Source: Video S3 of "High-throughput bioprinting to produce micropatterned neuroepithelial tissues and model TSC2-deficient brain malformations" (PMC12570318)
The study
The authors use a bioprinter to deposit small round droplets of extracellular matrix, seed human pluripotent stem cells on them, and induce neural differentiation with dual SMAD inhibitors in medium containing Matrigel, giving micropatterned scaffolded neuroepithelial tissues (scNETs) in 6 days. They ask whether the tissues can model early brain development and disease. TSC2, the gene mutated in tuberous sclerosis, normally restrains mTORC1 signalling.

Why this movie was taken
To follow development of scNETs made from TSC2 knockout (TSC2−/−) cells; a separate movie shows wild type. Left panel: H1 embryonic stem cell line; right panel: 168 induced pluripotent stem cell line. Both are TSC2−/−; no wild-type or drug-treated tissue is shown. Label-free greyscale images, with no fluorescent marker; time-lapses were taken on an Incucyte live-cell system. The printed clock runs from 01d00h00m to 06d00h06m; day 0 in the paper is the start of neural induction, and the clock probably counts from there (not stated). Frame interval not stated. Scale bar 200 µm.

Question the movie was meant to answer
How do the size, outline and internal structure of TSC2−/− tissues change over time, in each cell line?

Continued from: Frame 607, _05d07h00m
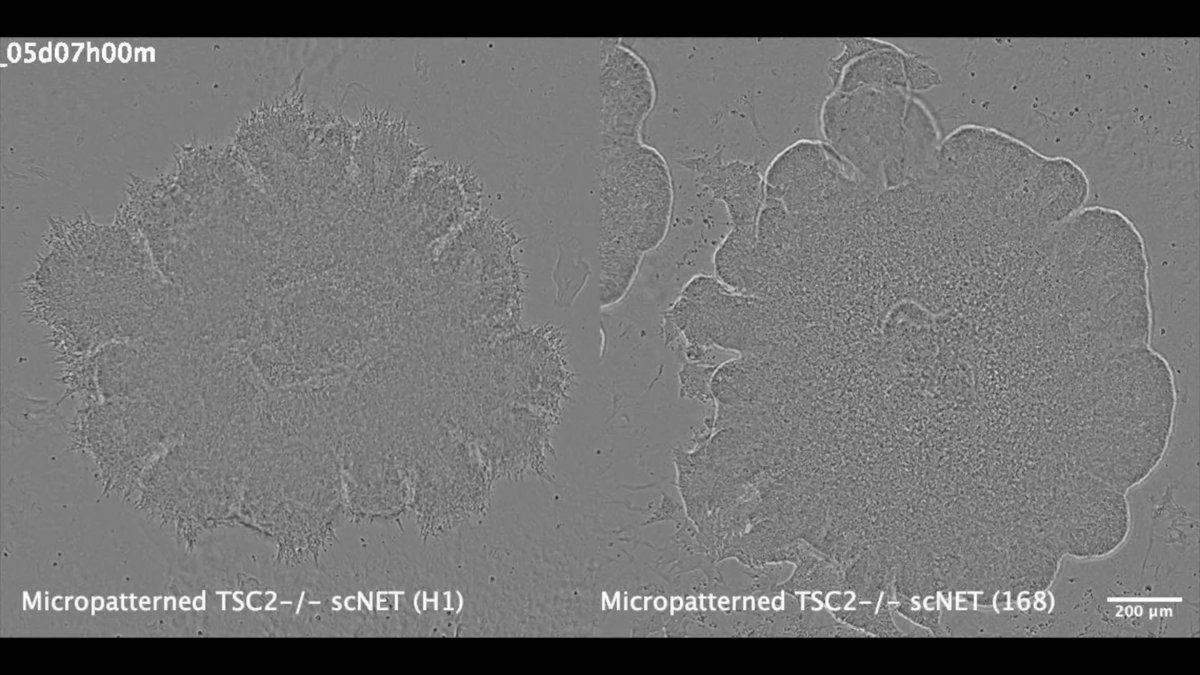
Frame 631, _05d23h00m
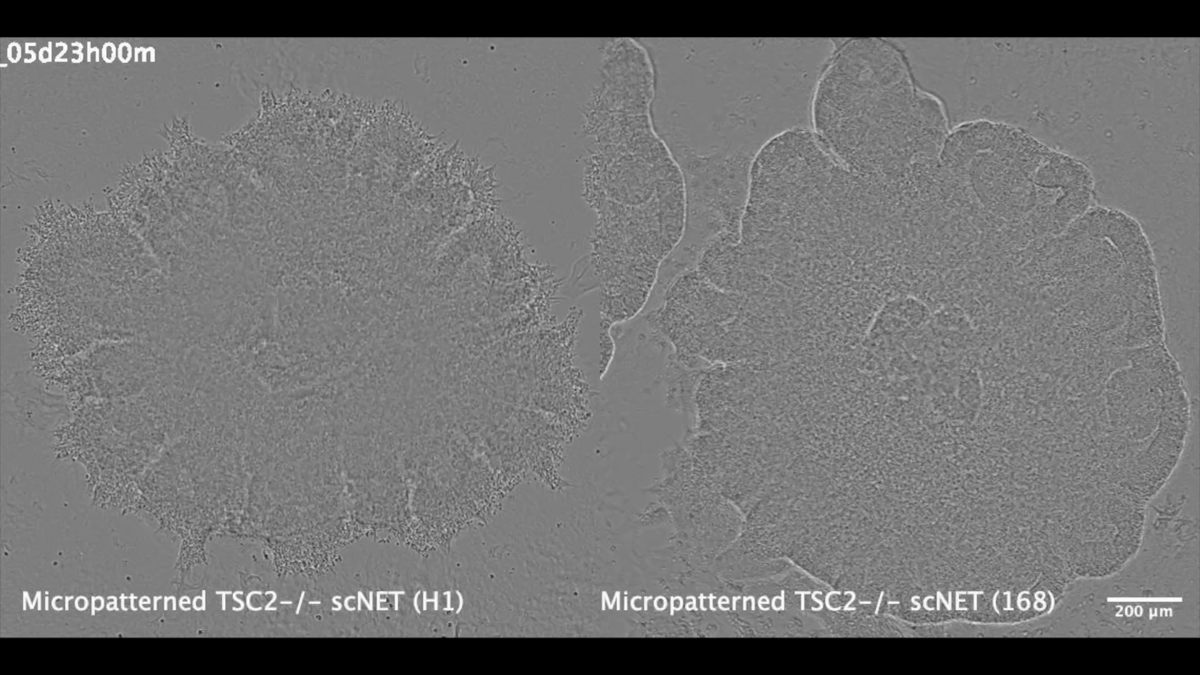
Both tissues reach day six broader and with fuller outlines, most of the change falling in a 12-hour jump after 05d11h. The 168 outer margin gains about 30 µm overall, with only 10–15 µm by 05d11h, so its post-recovery spreading has slowed, although an unseen contraction could have intervened and the field may have shifted during the gap. Along the spiky flank, cells fill most of the slit and concave bays, and the large tongue bulges where its thin cap had been. Cohesive tissue has probably overrun or absorbed the fringe, though softer focus may hide remaining thin cells. H1 widens by about 6%, partly filling its clefts while keeping a spiky edge.

Inside several 168 lobes, new crescents and a loop run behind the rim. The crowded margin is probably thickening, buckling or folding over itself; a flat view cannot show a lumen. The 168 central arcs now border a lumpy area roughly 300 µm wide, supporting a persistent covered compartment, whereas H1's boundary is only patchy.

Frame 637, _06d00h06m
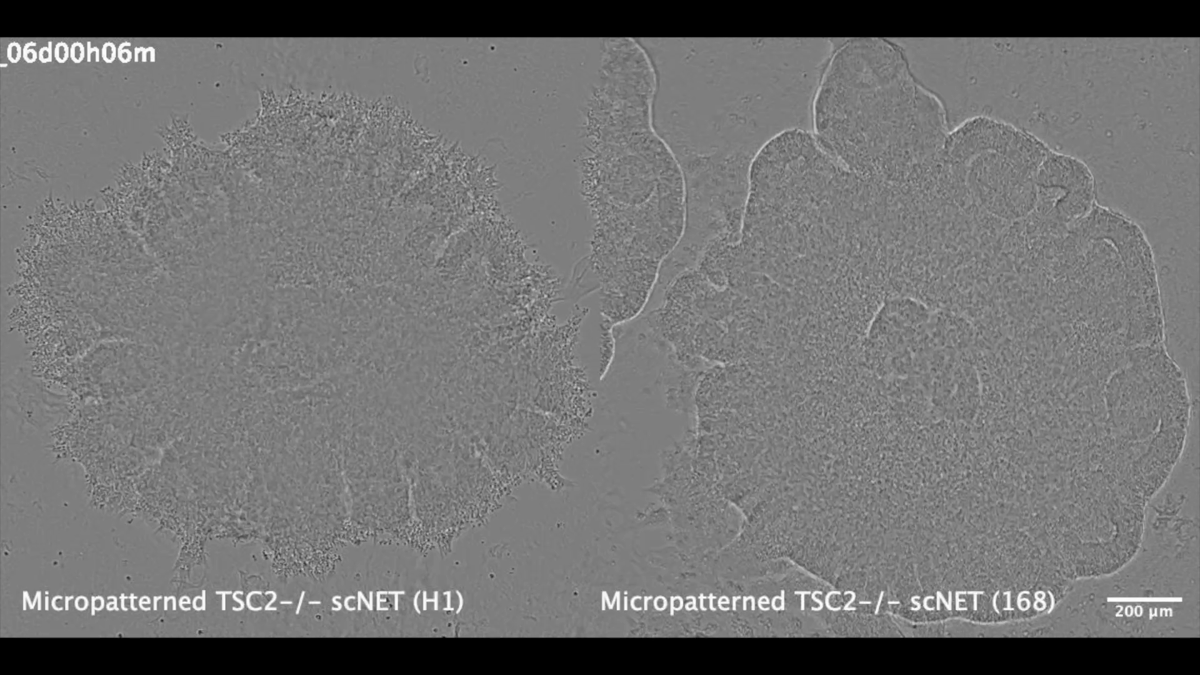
The 168 tissue does not contract this time: its outer margin and the neighbouring colony stay where they were, within a few micrometres. At the same point a day earlier, 168 drew in by 30–40 µm, so a contraction does not accompany every day boundary. This fits an external trigger such as a medium change, absent here, not yet acted upon, or already past during the unrecorded hours.

Internal outlines become easier to trace. In one upper 168 lobe, partial crescents now read as a nearly closed ring about 190 µm wide, and another loop persists in an outer lobe. The marginal epithelium has probably folded or rounded into local compartments, but the change came within an hour and focus may contribute. The 168 central arcs now form one smoother, incomplete outline about 300 µm wide with fainter lumps inside.

H1 keeps its size and spiky edge; its clefts stand out while its central boundary nearly disappears, which does not establish a sealed lumen. The two TSC2−/− lines therefore end with different margins and internal organisation.

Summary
Dual SMAD inhibition should steer these cells toward neuroectoderm while adhesion, cell-cell cohesion and probably growth shape each sheet. No marker here confirms fate, mTORC1 activity or division. From 01d00h to 06d00h, H1 widens from about 1.0 to 1.5 mm and 168 from about 0.95 to 1.4 mm; projected areas at least double.

Both margins start spiky. H1 forms lobes separated by clefts on day two; 168 follows more shallowly by 02d08h. H1 lobes become spiky again from about 03d23h and spread steadily outward. In 168, most of the edge stays smooth and rimmed, while one flank keeps a thin fringe that is largely overrun or absorbed after 05d11h.

The 168 tissue contracts by about 16 µm at 01d23h, 35 µm at 03d23h and 45 µm around 05d00h–01h, recovering within hours each time. An inward step at 04d21h is only a field shift. Its central compartment shrinks on day one, fades into flickering arcs, and ends inside a 300 µm outline. H1's ring persists for days, then fades.

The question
Partly answered. Size and outline are clear: both tissues expand and become lobed, but end with different edges, finely spiky in H1 and mostly smooth in 168 (01d00h, 02d22h, 04d05h, 06d00h).

Internal structure is less clear. The central ring at 01d00h is probably the rim of an upper layer closing inward, because the wild-type movie shows such a ring start at the edge. H1's ring narrows slightly, then widens to over 300 µm and nearly disappears by 06d00h. In 168, a multi-structured centre gives way to faint arcs, then a lumpy central compartment plus loops in several lobes. A sealed lumen is not demonstrated in this movie. The study's 3D stain of a day-6 H1 TSC2−/− tissue does show an internal ZO-1-lined patch at least 140 µm wide, so an apical surface can lie hidden in such sheets.

In the separate wild-type movie, the margins stay rounder without petal-like lobes. Area grows by about 15% (H1) and 30% (168) from 01d00h to 04d02h, against about 40% or more here; wild type spreads strongly later. Faster early spreading and lobing may therefore follow TSC2 loss, but with one tissue per line and a larger starting 168 tissue this is only suggestive.

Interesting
1. The 168 tissue and its neighbour contract together and recover, while H1 changes little. At 01d23h the field and the floating debris shift in the same hour, so a handling step probably triggers actomyosin tension; I am fairly confident of a shared trigger, less of its identity. Log medium changes, perform sham exchanges, and inhibit ROCK or myosin II.

2. The lines end with opposite margins despite sharing the mutation. Adhesion, cohesion or differentiation may differ; the difference is clear, but one tissue per line could mislead. Compare replicates with isogenic wild types, staining N-cadherin, paxillin, phospho-myosin, PAX6 and SOX10, including the 168 fringe.

3. Late crescents and a near-closed ring about 190 µm wide appear in 168 lobes. They may be extra folds or lumens; confidence is low to moderate. Confocal sections with ZO-1, PODXL and laminin would show polarity, while TSC2 rescue or rapamycin would test mTORC1 dependence.

